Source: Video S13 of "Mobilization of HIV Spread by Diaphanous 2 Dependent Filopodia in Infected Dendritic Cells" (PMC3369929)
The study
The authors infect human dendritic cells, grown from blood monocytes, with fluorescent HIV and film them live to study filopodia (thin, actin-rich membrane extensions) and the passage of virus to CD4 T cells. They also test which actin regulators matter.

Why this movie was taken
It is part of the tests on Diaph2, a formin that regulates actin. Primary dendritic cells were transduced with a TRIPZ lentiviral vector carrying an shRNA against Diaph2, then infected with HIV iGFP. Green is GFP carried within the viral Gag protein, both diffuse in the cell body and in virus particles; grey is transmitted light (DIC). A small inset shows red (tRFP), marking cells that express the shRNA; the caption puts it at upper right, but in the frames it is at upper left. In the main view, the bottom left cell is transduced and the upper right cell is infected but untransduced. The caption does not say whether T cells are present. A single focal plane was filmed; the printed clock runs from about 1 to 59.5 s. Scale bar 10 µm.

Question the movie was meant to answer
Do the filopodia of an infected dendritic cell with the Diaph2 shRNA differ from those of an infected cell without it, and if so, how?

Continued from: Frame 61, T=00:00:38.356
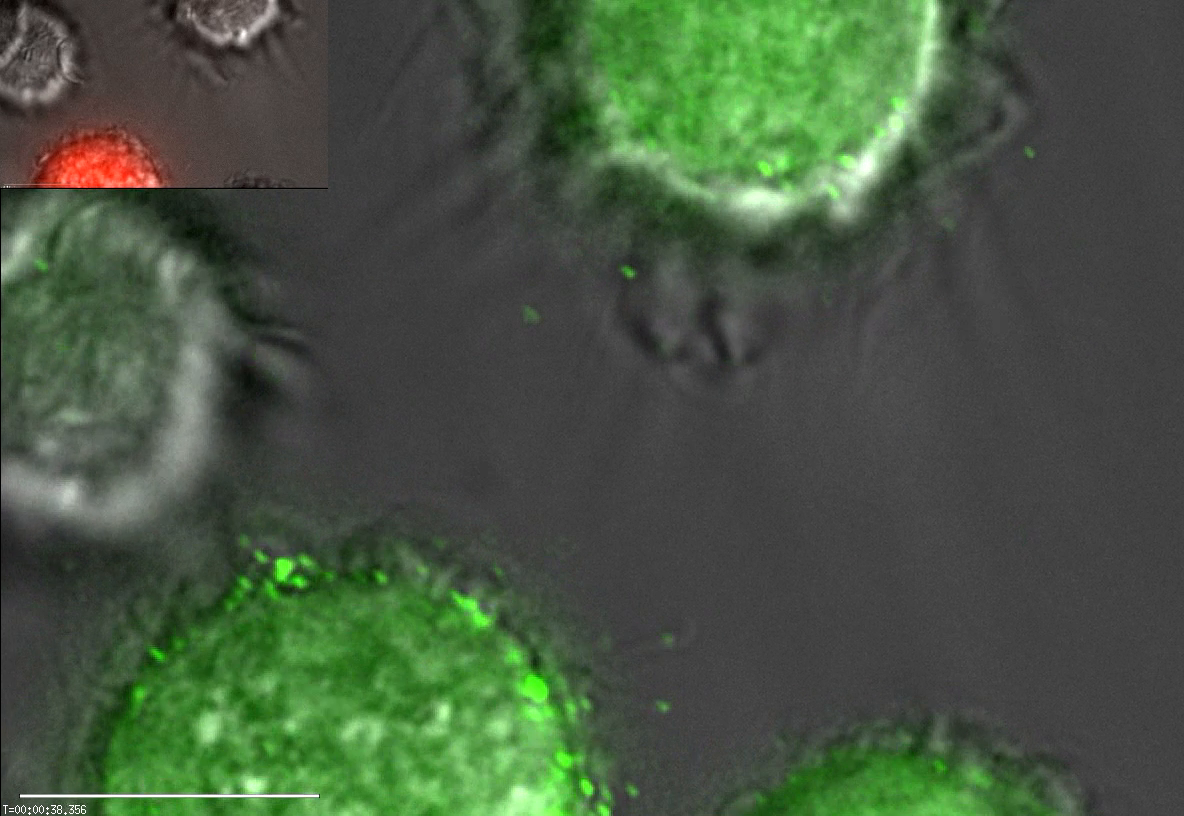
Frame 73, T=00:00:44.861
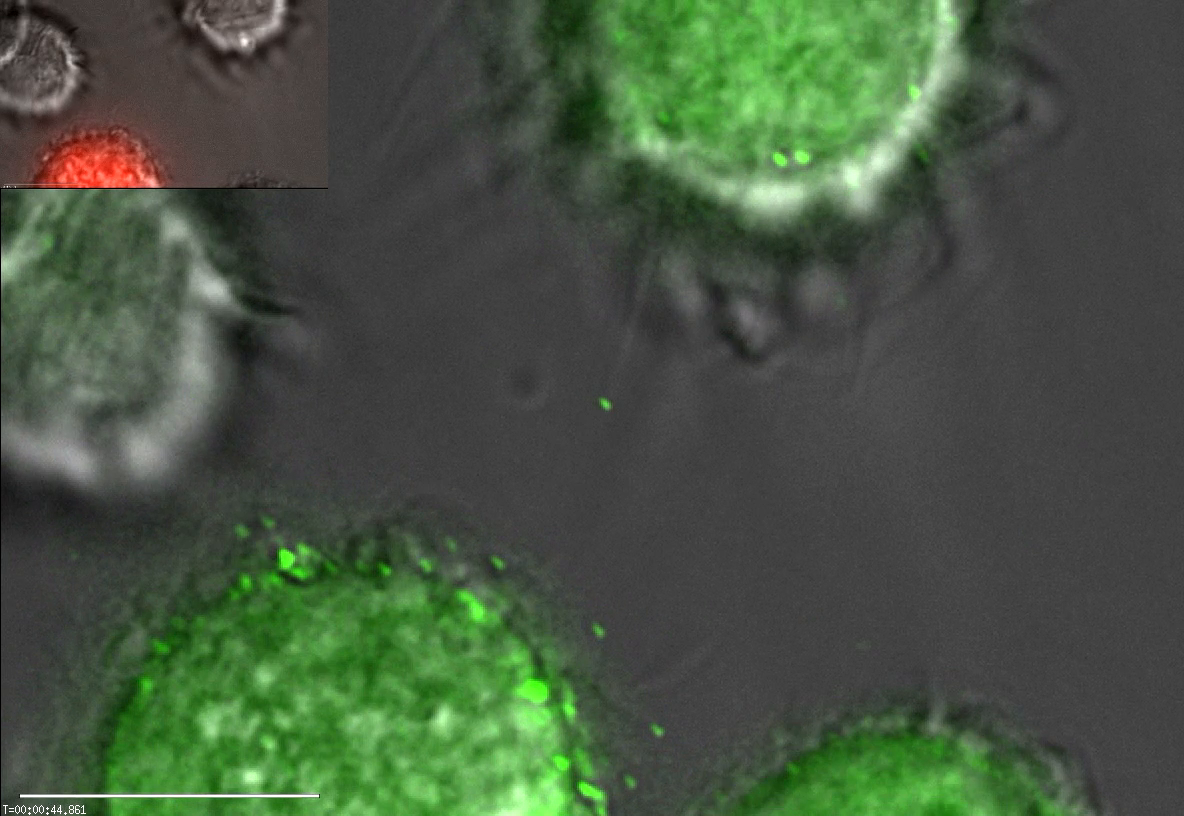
The untransduced cell's filopodia fold and swing while its body shifts about half a micron. Its hooked extension holds its two open strands until about 41.6 s, then buckles within 1.6 s into a compact fold, while the Gag punctum beside it stays nearly put until it disappears in the last step. Another punctum now sits at the end of a faint, straight shaft about 8-9 µm from the body. One appeared within about 0.6 µm of that spot near 40 s, so a virus-tipped filopodium is probably sweeping through focus, and it is much longer than any seen on the shRNA cell.

The tRFP-negative neighbour's lower margin shifts over 1 µm and its spread filopodia converge to a point; a Gag punctum flashes on its rim, fitting rolling.

The shRNA cell keeps its fringe. Its farthest punctum vanishes after 40 s; the one about 2.5 µm closer was already present then, so these are two particles and not one carried inward. The punctum of its thin filopodium slides about 0.8 µm along the margin at much the same distance, and a faint curved strand 3-4 µm long swings straighter nearby. The infected cell beside it also shows only short projections, but the tRFP view stops at its fringe, so whether it expresses the shRNA is unknown and it cannot serve as a control.

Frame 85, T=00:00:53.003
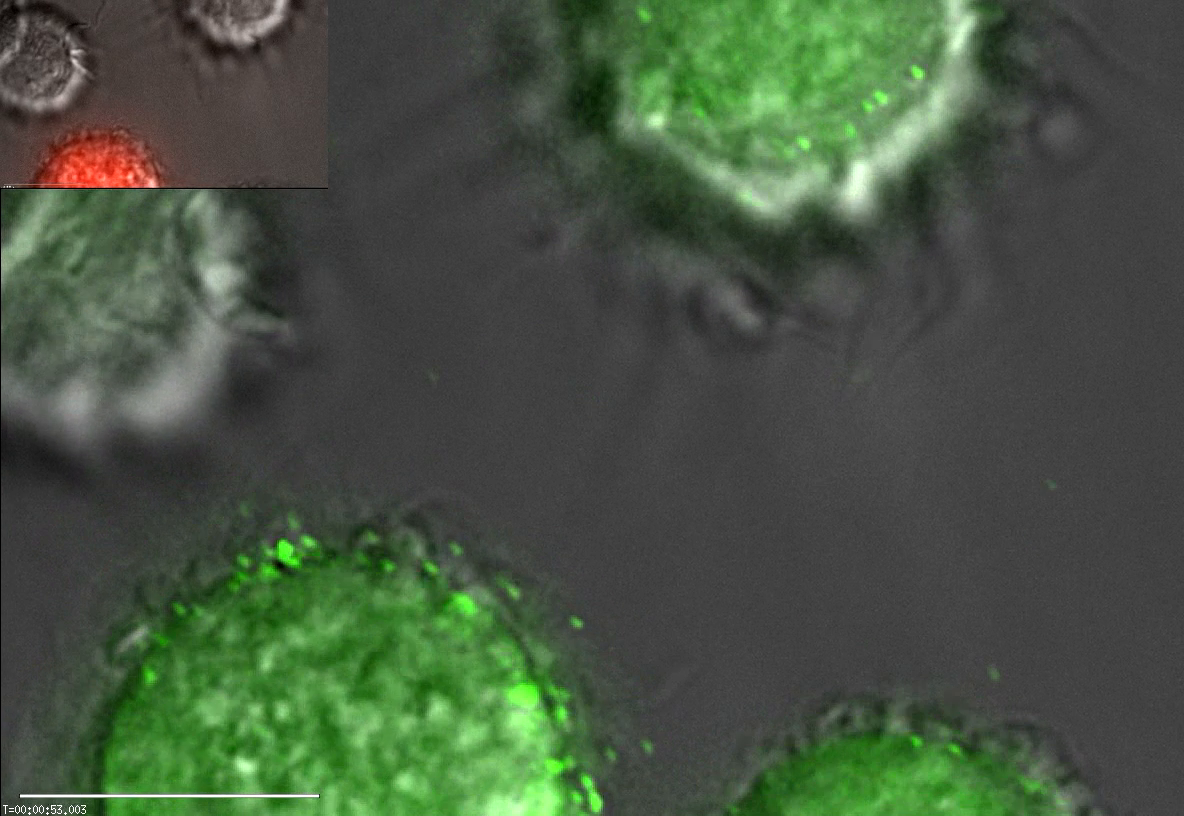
The untransduced cell keeps bringing different virus-bearing filopodia into focus although its body is now almost stationary, so it is probably rotating or tilting in place, and the tRFP-negative neighbour still rolls. On the untransduced cell, the Gag punctum at the end of the faint shaft stays within 0.5 µm until about 48 s, too steady for a free virion, then vanishes by 49.8 s. Another appears about 8 µm away, near where a second faint shaft ended; it moves under 1 µm before fading, so it is probably also a filopodium-borne particle. A new arc of internal puncta likewise suggests rotation.

The neighbour's lower margin recedes about 1.5 µm, half of it in the single step from 46.5 to 48.1 s, while its pointed projection moves the other way, as rolling would produce.

The shRNA cell keeps its short fringe. The punctum of its thin filopodium disappears after 46.5 s, probably out of focus, and the curved strand, 3-4 µm long, stays faintly visible to about 51 s. One outlying punctum creeps inward about 0.75 µm over 8 s, but the nearby body moves up to half as far, so retrograde transport is only possible. Faint puncta seen only once in the open medium may be free virus.

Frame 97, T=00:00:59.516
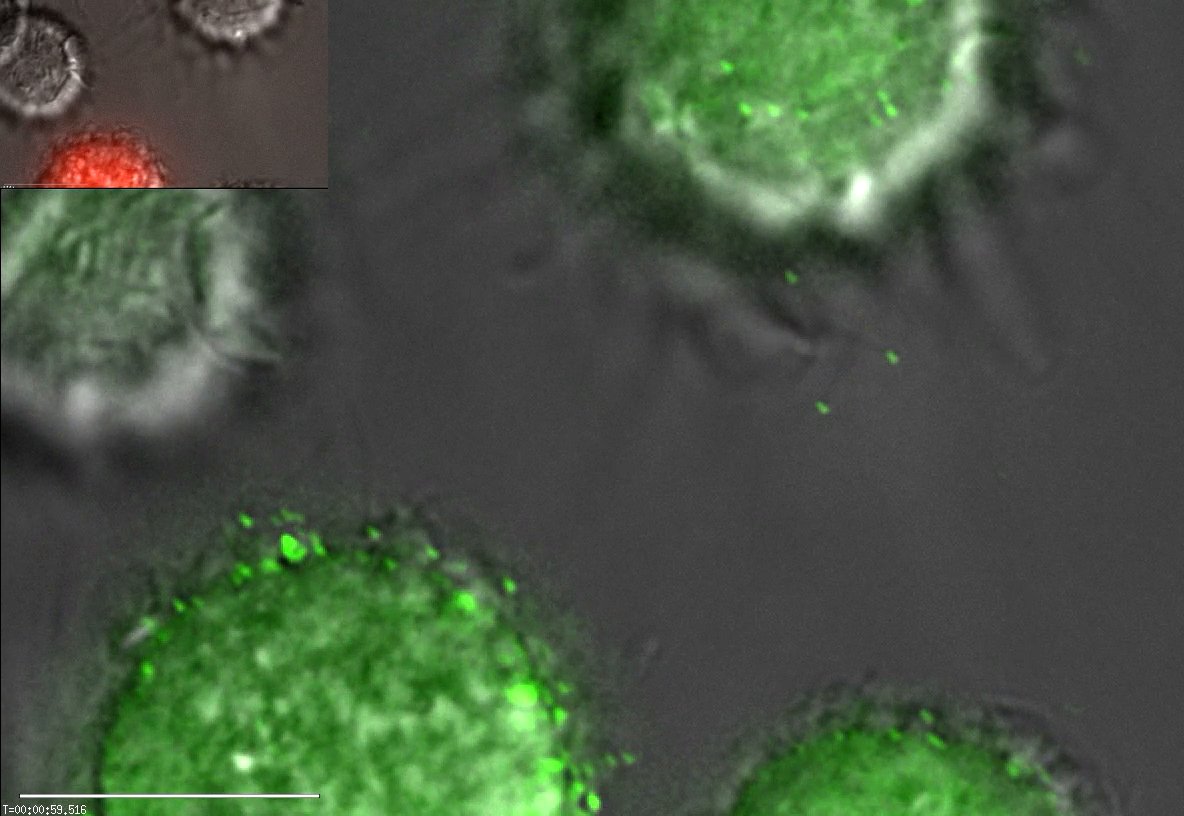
The untransduced cell now gives the clearest view of virus held out on filopodia. Its hooked extension unfolds from a compact knot into a tapered strand, and by 57.9 s a fine thread from it leads to a bright Gag punctum about 5 µm from the body. A second punctum marks the end of the faint shaft tipped by a dim one earlier. Both move only about 0.4-0.7 µm in the last step, and a third, nearer the body, stays similarly confined for 5 s, supporting attachment. On the flank, a curved filopodium swings outward and straightens. The margin barely shifts while internal puncta are replaced, so rotation, with flexing shafts, explains this better than actin growth.

The shRNA cell ends with its short fringe, marginal Gag clusters and at most a faint short strand nearby. The contrast fits a Diaph2 requirement for long filopodia, not for Gag reaching the periphery, nor for every thin filopodium, since one 3-4 µm long was visible earlier. The infected cell beside it also looks short-fringed, but its tRFP status is not shown, so it neither supports nor weakens the contrast. One cell of each kind in a single plane cannot settle causation. No transfer to another cell is seen.

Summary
Dendritic cells extend actin-supported filopodia, and infected cells can carry Gag-labelled HIV on them. The untransduced cell bore long, flexible filopodia throughout, one reaching roughly 10 µm at 1 s. Its body drifted about 5 µm, mostly one way and almost all before 43 s, and probably rolled, as different internal Gag puncta kept coming into focus. Its hooked filopodium looped, straightened by 17 s, re-looped by 22–25 s, buckled by 45 s and unfolded by 59.5 s. A flank filopodium collapsed near 22 s, then reopened by 38 s, so bending or tilting explains these changes better than actin assembly and disassembly. Gag puncta moved with filopodia around 38 s and sat on thin shafts about 8–9 µm out at 45 s and about 5 µm out at 58–59.5 s, which supports attachment.

The shRNA cell moved only about 1 µm and kept a short fringe, with bright Gag clusters along its margin. Beyond the fringe it held at least one faint, thin filopodium 3–4 µm long, apparently tipped with Gag, clearest from 24 to 33 s. No transfer of virus to another cell was seen.

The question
Partly answered. The tRFP-positive cell shows a short, fuzzy fringe in every frame and, beyond it, only a few faint thin extensions of about 3–5 µm (17–51 s). The untransduced infected cell shows filopodia of about 5–10 µm, some apparently tipped with Gag (1, 17, 45 and 59.5 s). So the difference seen is in length and prominence: the shRNA cell is not bare, and Gag still reaches its periphery. This fits Diaph2 supporting filopodial length; a later study describes Diaph2 as the route by which new virions enter long filopodia of infected dendritic cells [PMC4652184]. An uninfected dendritic cell in the same paper's Video S2 also carries short, fine filopodia, so the shRNA cell may simply look closer to baseline. No growth was clearly observed in either cell. Causation is not settled: this is one cell of each kind in one focal plane, tRFP does not measure Diaph2 loss, and there is no control shRNA. A second infected, short-fringed cell cannot help, because the tRFP inset stops at its fringe.

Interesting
1. The shRNA cell holds large Gag clusters at its margin, nearly fixed from 1 to 59.5 s. They could be assembly sites, retained virions or surface-connected compartments. Their persistence is clear, but their nature and any link to Diaph2 are not. Surface staining for Env, electron microscopy and control shRNA would test this.

2. One Gag punctum stayed 2.5–4 µm beyond the shRNA cell's margin from about 16 to 46 s, and a faint shaft led to it for part of that time. Virus-tipped filopodia may therefore survive knockdown, only shorter and thinner, through remaining Diaph2 or another actin regulator. I am fairly confident of the tether and unsure of the cause. A membrane dye, fast 3D imaging and a measure of Diaph2 in each cell would help.

3. The untransduced cell and the tRFP-negative neighbour drifted about 5 and 3.5 µm in broadly the same direction, while the shRNA cell and the short-fringed infected cell moved only about 1 µm. Looser adhesion, or fluid drag on long filopodia, could explain this. The difference is clear, the cause speculative. Controlled flow and adhesion imaging in many scored cells would test it.

